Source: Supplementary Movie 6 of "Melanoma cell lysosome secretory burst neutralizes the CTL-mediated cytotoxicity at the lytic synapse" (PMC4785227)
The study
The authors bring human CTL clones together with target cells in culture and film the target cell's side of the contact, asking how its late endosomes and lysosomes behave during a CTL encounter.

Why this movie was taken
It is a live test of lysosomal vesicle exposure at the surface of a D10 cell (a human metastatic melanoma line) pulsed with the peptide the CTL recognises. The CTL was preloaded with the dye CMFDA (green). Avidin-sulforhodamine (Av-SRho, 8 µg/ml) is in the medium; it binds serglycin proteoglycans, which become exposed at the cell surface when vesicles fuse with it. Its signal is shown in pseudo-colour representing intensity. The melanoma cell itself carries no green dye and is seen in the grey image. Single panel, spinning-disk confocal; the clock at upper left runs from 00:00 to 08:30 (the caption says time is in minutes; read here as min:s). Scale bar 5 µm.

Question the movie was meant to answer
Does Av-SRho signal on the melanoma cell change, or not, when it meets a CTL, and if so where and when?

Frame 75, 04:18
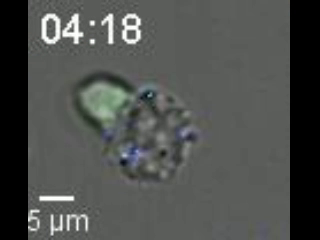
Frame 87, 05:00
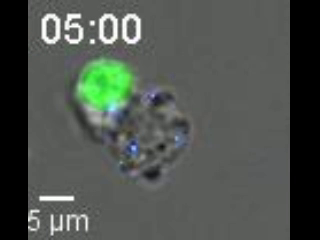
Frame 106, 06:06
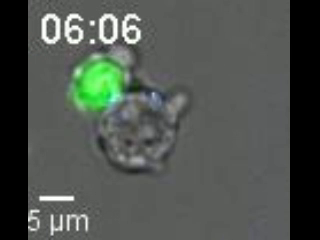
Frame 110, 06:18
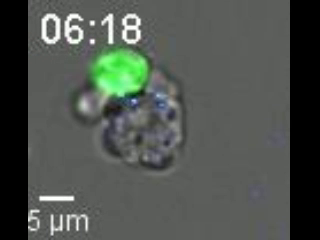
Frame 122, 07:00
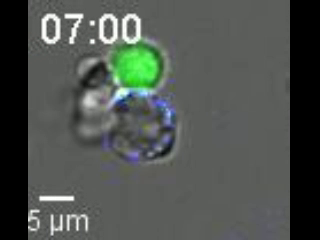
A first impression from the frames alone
Av-SRho builds and persists at the contact while it fades elsewhere, then spreads around the body. Seen: after stable attachment (about 03:54-04:18) a spot enters the interface at about 04:54 and stays. From about 05:18 to 06:12 the interface is the main labelled site, while most lower and far-flank spots fade and the top spot remains. At about 06:24 label rises around the body margin. Known: Av-SRho reports exposed serglycin, and CTL granules also carry serglycin. Inference: the target may direct its late endosomes or lysosomes to the synapse before a wider response. Local secretion could do more than patch membrane: proteases or other lumenal content released into the cleft might blunt perforin, making this a defence by the target. Alternatives are CTL degranulation, or older surface material swept into the contact.

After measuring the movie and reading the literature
Melanoma lysosome label builds at T-cell contact
When a killer T cell attaches to a melanoma cell, a marker of exposed lysosomal contents builds up at the contact, in most of the films before it increases around the rest of the cell, and the source paper itself reports this and explains it as a defence against perforin.

What this movie cannot decide comes first. No serglycin-null cells, perforin-deficient T cells or fusion reporter were filmed, so the source and cause of the label rest on the paper. The reported fading elsewhere also failed its test: at matched image sharpness the rest of the cell is no dimmer during the contact-first phase than before (medians 3,628 and 3,726, p=0.52).

What holds is that lysosomal contents become exposed where the T cell attacks. Contact label is present in 37 of 37 images from 04:54 on, and per area it exceeds the rest of the cell in 13 of the first 14. By total signal it leads in only 7 of 10 images between 05:18 and 06:12. At 06:24 the body margin brightens, reaching about nine times the pre-contact level at the end; part of the first step may be focus. The start is uncertain because the T cell is out of focus until 04:48.

Across films, a contact gain occurs in 4 of 4 pulsed melanoma conjugates (Movies 6, 8, 14, 15). The order, contact before the rest, holds in 3 of 4. Movie 8 cannot show it, because that cell is labelled inside from the start. In Movies 14 and 15 the lag is minutes, and in Movie 14 the distal label later declines. No contact gain is seen in one unpulsed film and one film of cells silenced for SNAP-23, the latter with the T cell often out of focus.

Which cell releases the material is inferred. T-cell granules take up the same dye, so the label alone cannot say. In Movie 15 new avidin lies on the melanoma side of the T cell's granules. The paper adds that melanoma CD107a-GFP moves to the contact and that silencing SNAP-23 in the melanoma cell abolishes this and the label. JY targets contain serglycin too, yet are reported to show barely detectable exposure. I put melanoma origin at about 75%.

The paper already tells this story: trafficking directed to the synapse plus enhanced global exocytosis, stills of this film in Fig 4c and the synaptic bias in Fig 4f. It tests the defence with perforin degradation in vitro and with lysosome and protease inhibition in cells, and suggests calcium entry through perforin pores as trigger. Lysosomal release within seconds of pore injury is known elsewhere.

What remains is a split time course, in three conjugates. Large blebs at 06:06 precede the wider rise here, but Movie 14 gives no such link. As a discovery, this is already told by its own source.

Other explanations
1. CTL degranulation supplies the serglycin (about 15% as main source; a minor share is likely). For: Av-SRho labels perforin-positive CTL granules, CTL granules use serglycin, label follows granule polarisation, and in Movie 15 it lies right beside those granules. Against: lost when SNAP-23 is silenced in the melanoma cell; reported barely detectable with JY targets (those movies not opened), although JY cells contain serglycin. 
2. Older surface or internal label moved to the contact (about 10% as main source; plausible for the first spot). For: in Movie 8 the internal patch falls as the contact rises. Against: Movies 14 and 15 begin with almost no label elsewhere (0-32 px) yet gain 148-368 px at the contact, and total label in Movie 6 rises several-fold. 
3. Focus or display artefact. Best explanation of the distal fade (about 80%: matched-sharpness p=0.52); it also blurs onset time and may add to the 06:24 step. It does not explain a contact gain in 4 of 4. 
4. Injured membrane binding avidin non-specifically (about 20% for part of the late rim label). For: blebs at 06:06 precede the rise. Against for the contact: label appears before blebs in Movie 6; and in Movie 14 a knobbly surface is present before any label.

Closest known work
PMC4785227 (opened): the source and the nearest paper; same contact-directed exposure, same wider exocytosis, same defence reading. Left as new: only a split contact/distal time course, in 3 of 4 conjugates. 
PMC8410835 (opened at passages): sublethal perforin hits and calcium-triggered vesicle fusion at the damage site, citing Keefe 2005 and the source paper; the passages show no staged lysosome exposure. 
PMC4814109 (opened at passages): pore injury releases lysosomal cathepsins within seconds, which take part in repair; toxin-wounded cells, no T cell. 
PMC8873490 (opened at passages): CTL granules use serglycin, and some release attack particles; bears on the CTL-origin rival. 
PMC11850619 (abstract only): acidic pH inactivates perforin; another route to blunt it.

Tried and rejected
Distal depletion: rejected as unproven. CMFDA bleed-through: rejected, with at most 881 units in 29 pre-onset images that have a band beside a green CTL; 20 further images had no usable band and are not evidence. Contact as the strongest site in every image: rejected, 7 of 10 by total signal. Movie 8 as support for the order: withdrawn (contact exceeds the rest in 141 of 257 images; label elsewhere precedes it). Its internal patch may also leave the plane. First segmentation was broken and redone. Cell centres in Movies 8, 14 and 15 were hand-read on sampled frames and interpolated, so near/far counts are approximate. The unpulsed pixel count has no positive case in that movie and only supports viewing. JY Movies 9-10 and CD107a Movies 5, 11, 13 could not be opened within the five allowed.

